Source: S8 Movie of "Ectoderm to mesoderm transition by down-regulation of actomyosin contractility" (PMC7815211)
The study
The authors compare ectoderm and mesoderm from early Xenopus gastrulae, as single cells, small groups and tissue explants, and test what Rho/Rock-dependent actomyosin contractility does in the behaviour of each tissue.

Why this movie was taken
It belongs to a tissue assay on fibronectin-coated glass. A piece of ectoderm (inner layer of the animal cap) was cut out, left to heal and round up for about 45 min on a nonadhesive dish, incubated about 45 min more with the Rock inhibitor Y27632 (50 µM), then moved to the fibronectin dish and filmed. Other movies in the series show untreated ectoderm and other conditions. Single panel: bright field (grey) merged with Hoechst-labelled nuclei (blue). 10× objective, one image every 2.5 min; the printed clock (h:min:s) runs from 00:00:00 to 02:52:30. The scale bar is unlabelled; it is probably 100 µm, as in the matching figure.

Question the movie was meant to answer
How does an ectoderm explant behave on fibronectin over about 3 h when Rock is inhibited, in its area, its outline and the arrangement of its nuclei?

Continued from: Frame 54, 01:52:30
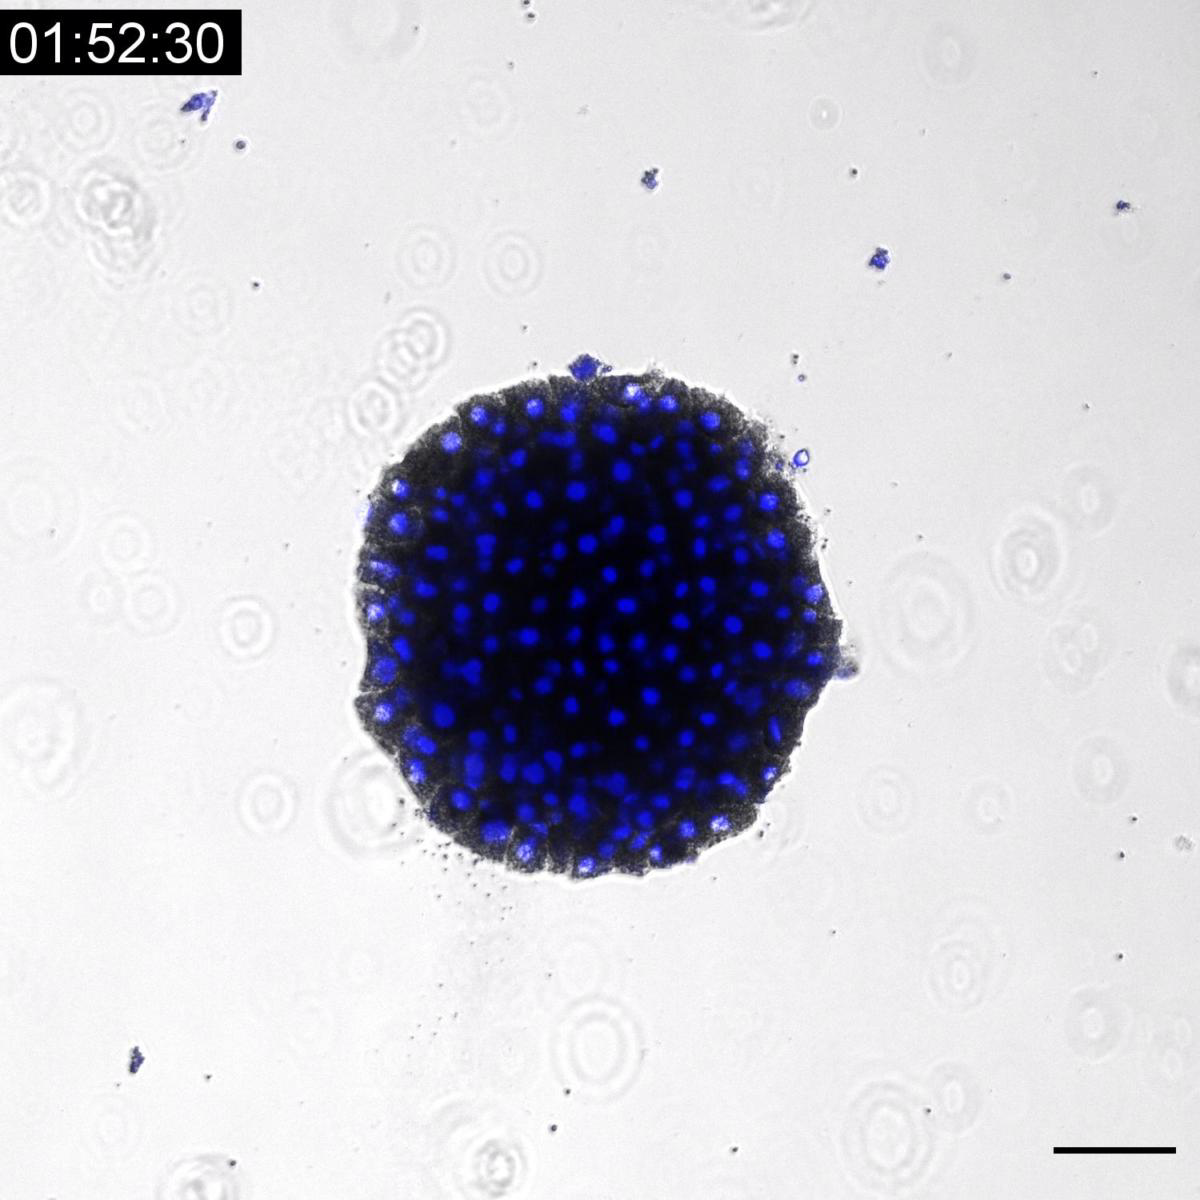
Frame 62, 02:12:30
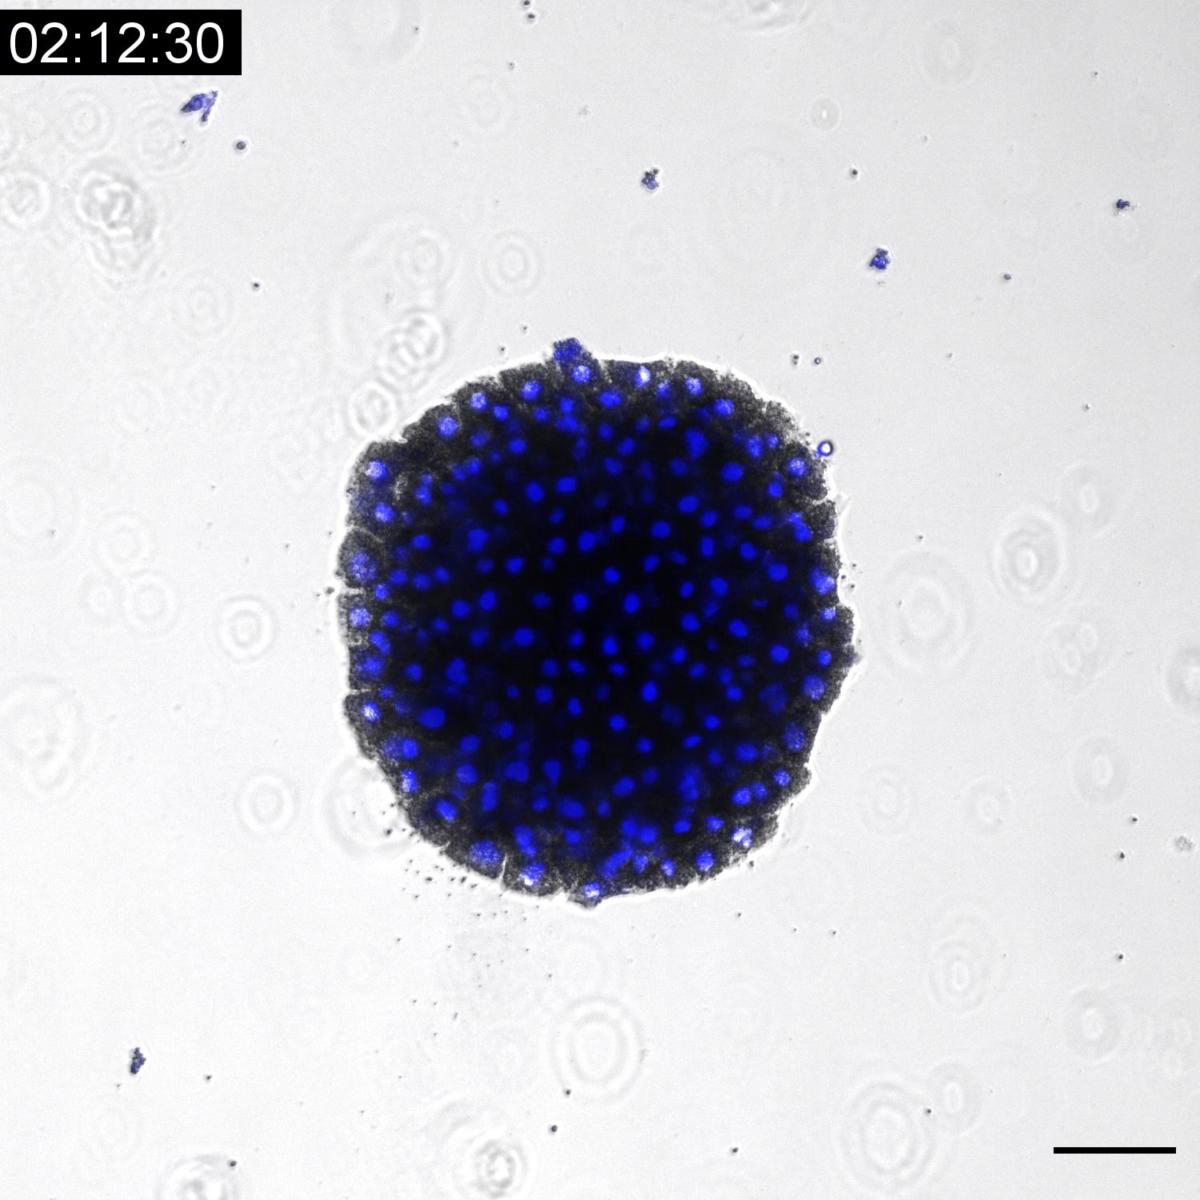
The explant keeps spreading, a little faster than before, while holding together as tissue. Its rim cells advance about 10-25 µm over the fibronectin, if the bar is 100 µm, enlarging the outline by roughly 16%. The concave stretch above the right-hand point fills in progressively as the cells there advance further than the point itself, continuing the catching-up seen earlier.

The Hoechst-labelled nuclei move apart radially: central ones shift only a couple of micrometres, those midway out about 5 µm, and those near the rim roughly 15 µm, largely keeping their neighbours. The patch of central nuclei thus enlarges by about a tenth, so the basal layer is expanding as well as the margin, as it did during settling. Marginal traction could stretch this layer, or its own cells may be spreading on the matrix; deeper cells joining it cannot be excluded.

Clefts between rim cells multiply and widen on the left flank, making the edge notched. At the upper left a small pale pocket also opens behind a rim cell from about 02:07, between it and the tissue inside. Marginal contacts are probably loosening locally, perhaps because low cortical tension gives junctions less support, but no rim cell breaks away.

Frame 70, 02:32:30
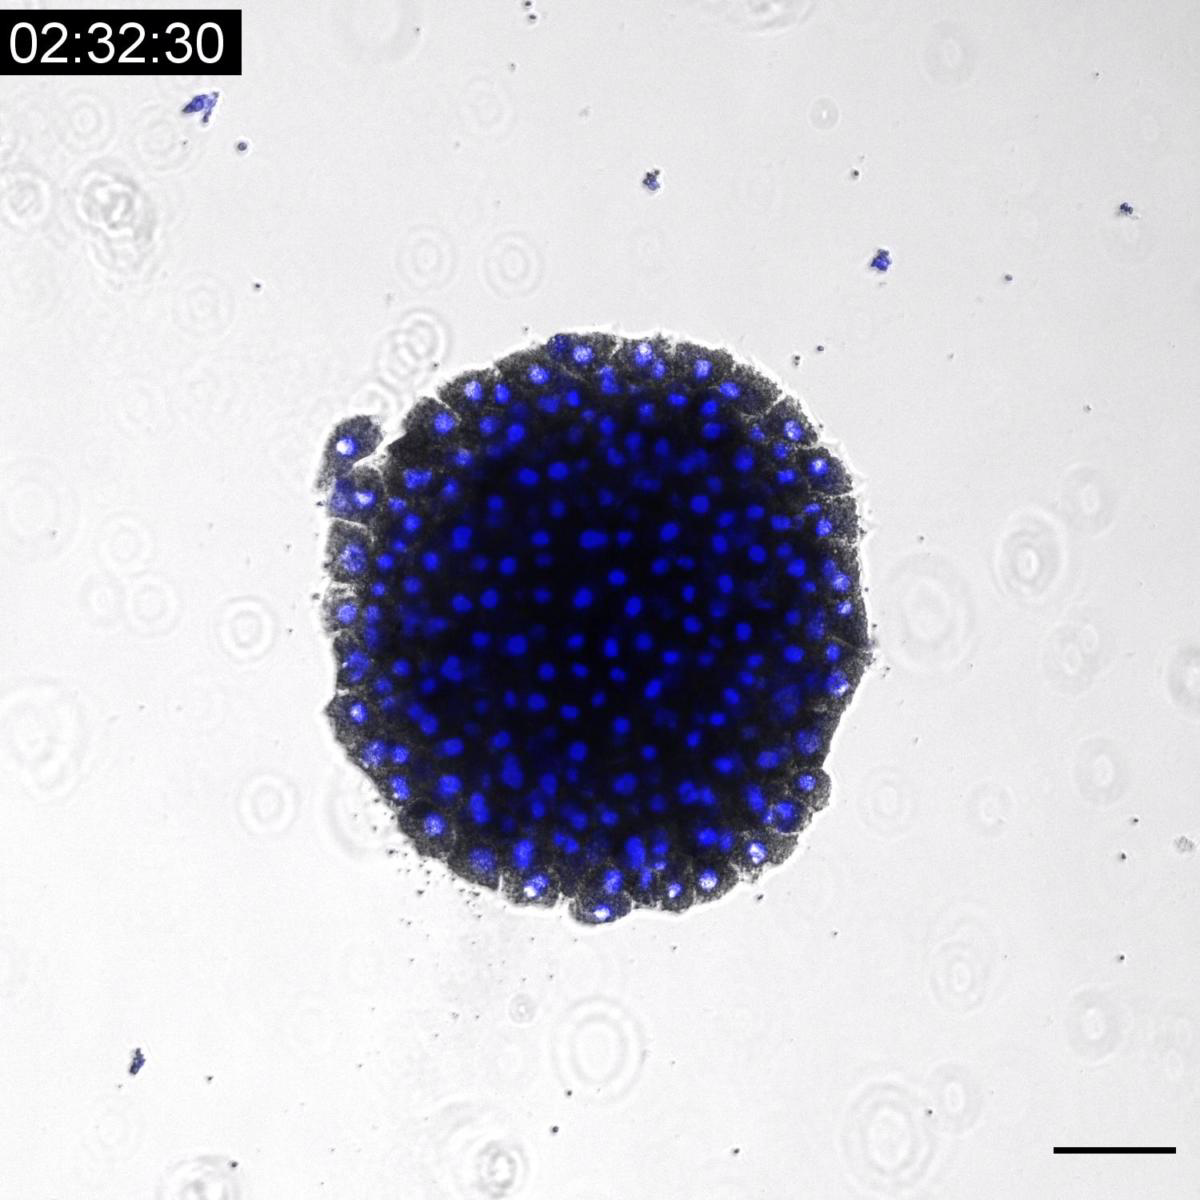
The explant keeps spreading, but its marginal cells are now separating from one another along the edge. The rim advances about 10-20 µm on most sides, if the bar is 100 µm, enlarging the outline by roughly 13%. Clefts once prominent on the left flank now divide rim cells along the top, right and lower margins too, so individual cells protrude as separate rounded lobes.

The clearest case is a cell at the upper left. The pocket behind it grows while the notch between it and the neighbour above deepens, and by 02:25-02:27:30 the two meet as one open gap. The cell then moves outward, separated from both its upper neighbour and the tissue behind, but still joined to the cell below. Integrin-based traction has probably outpulled these cadherin contacts; weak actomyosin support of the junctions could contribute, though this movie alone cannot show that.

The loose Hoechst-positive body at the top comes to lie nearly flush with the advancing margin, and may be overgrown or incorporated. Central nuclei barely shift while outer ones move outward, so the interior remains cohesive and visible loosening is confined to the rim and its attachment to the row behind.

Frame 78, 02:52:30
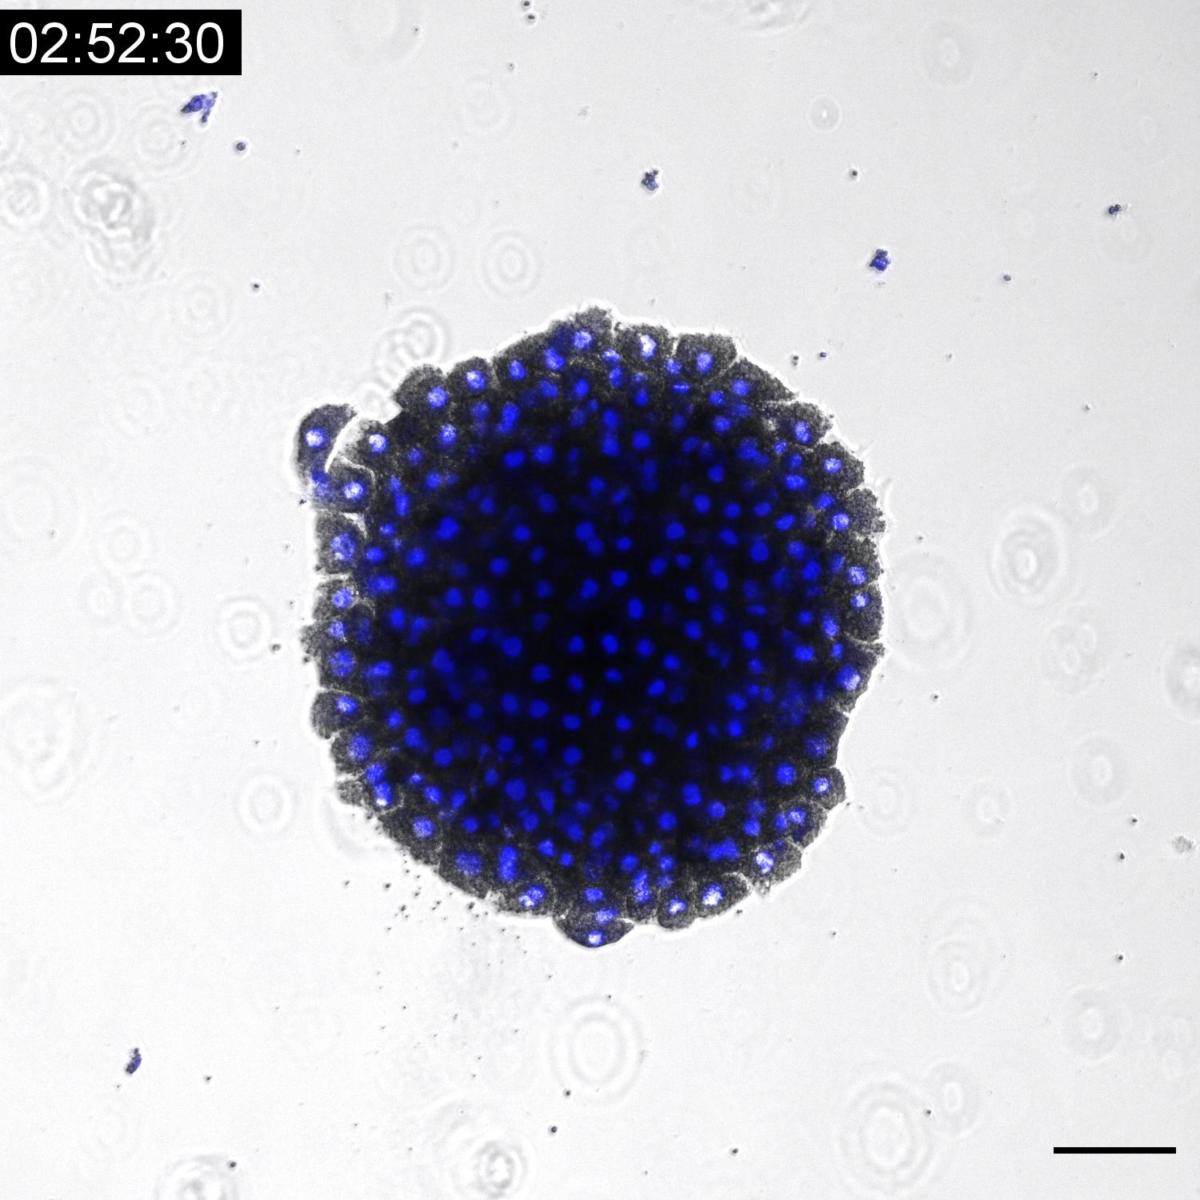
The explant is still spreading at the end, slightly more slowly, and its rim cells are now nearly individual units anchored to a cohesive interior. Most of the margin advances about 10-20 µm, if the bar is 100 µm, enlarging the outline by roughly a tenth, with no sign of a plateau. Clefts deepen around the edge, and one cell at the bottom protrudes about 20 µm beyond its neighbours.

The upper-left cell advances about 25 µm and its gap lengthens, yet it stays attached to the cell below. A second-row cell behind the gap moves outward too, its nucleus travelling roughly 25-30 µm in the last 15 min and standing out clearly from about 02:42 as the cell thins at the opening. The breach is thus being filled from behind, and contacts yield to traction without any cell detaching completely.

Central nuclei largely keep their arrangement while outer ones move outward. Overall the outline area has roughly doubled, so Rock-inhibited ectoderm can adhere and spread while its rim loosens. The untreated explant in the same series never exceeds its starting outline, which suggests that Rock activity normally restrains this spreading, though that compares one explant with one.

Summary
Ectoderm cells adhere to each other through cadherins and to fibronectin through integrins, while cortical actomyosin, activated through Rho and Rock, normally rounds cells and loads both kinds of contact. In earlier work gastrula ectoderm was stiffer and more cohesive than mesoderm, and losing myosin II softened it (PMC5537356). With Rock inhibited, the explant first settled. By 00:22:30 the basal nuclei had moved apart, a central patch gaining about a quarter in area, probably as the underside flattened. The scalloped outline rose about 5%, then shrank and smoothed to a minimum near 00:47. A cell or small group at the lower rim apparently lysed between 00:42:30 and 00:45.

Contact widened under an overhanging rim by about 01:00-01:07. From 01:15 marginal cells thinned and advanced, and the outline kept growing to the end, slowing only slightly. Margins advanced on all sides, so the explant spread without migrating as a whole. Boundaries between rim cells showed from about 01:25-01:30 and widened into clefts, and by 02:52:30 many cells protruded as separate lobes still anchored to the mass. The opaque centre stayed thick and cohesive. Integrin-based traction probably outpulled lateral rim contacts.

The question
The movie answers this clearly as description, for one explant. Area falls to about 0.95 of the starting value near 00:47, regains it at about 01:05, and reaches 1.2 times at 01:30, 1.6 times at 02:12:30 and twice at 02:52:30. The outline goes from scalloped (00:00) to smooth (00:45), then to a notched ring of partly separated cells (02:12:30, 02:52:30). Nuclei stay evenly distributed; outer ones move outward with a single-row rim, and central ones move apart while largely keeping their neighbours. The series' untreated explant shrinks to about 0.86 by 01:25 and ends near 0.93, with a smooth edge until late, when small points appear. This supports Rock restraining outline spreading, but it is one explant against one, and it does not show how contacts loosen. Deep layers are hidden.

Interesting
1. A patch of central nuclei roughly doubles in area, yet nuclear density there hardly changes, because dim nuclei appear in the gaps and many then brighten. Deep cells probably join the basal layer; radial intercalation of this kind thins the animal cap in the embryo (PMC4865533). Focus or division could contribute. Central nuclei also move apart in the untreated explant, whose outline does not grow, so Rock may limit the margin more than this inner movement. Confidence is moderate for the pattern, low to moderate for the cause. Test: confocal stacks with mosaic membrane labels and nuclear tracking.

2. Clefts open mainly between neighbouring rim cells, while most keep their attachment to the interior; the upper-left cell is the exception, losing its upper and rear contacts while staying joined below. Gaps also open between cells in the series' small group of inhibited ectoderm cells. Lateral contacts may be weaker or carry more load than rear contacts. The pattern is clear, the cause uncertain. Test: image cadherin and measure traction in treated and untreated explants.

3. Outline growth starts only after about 50 min, although basal nuclei spread from the outset. Contact probably widens under the overhang first; sustained marginal advance may need integrin engagement, or cell-made matrix, to build up. Confidence is moderate for the lag, low for the cause. Test: interference reflection imaging of contact area, varying fibronectin density or blocking integrin.

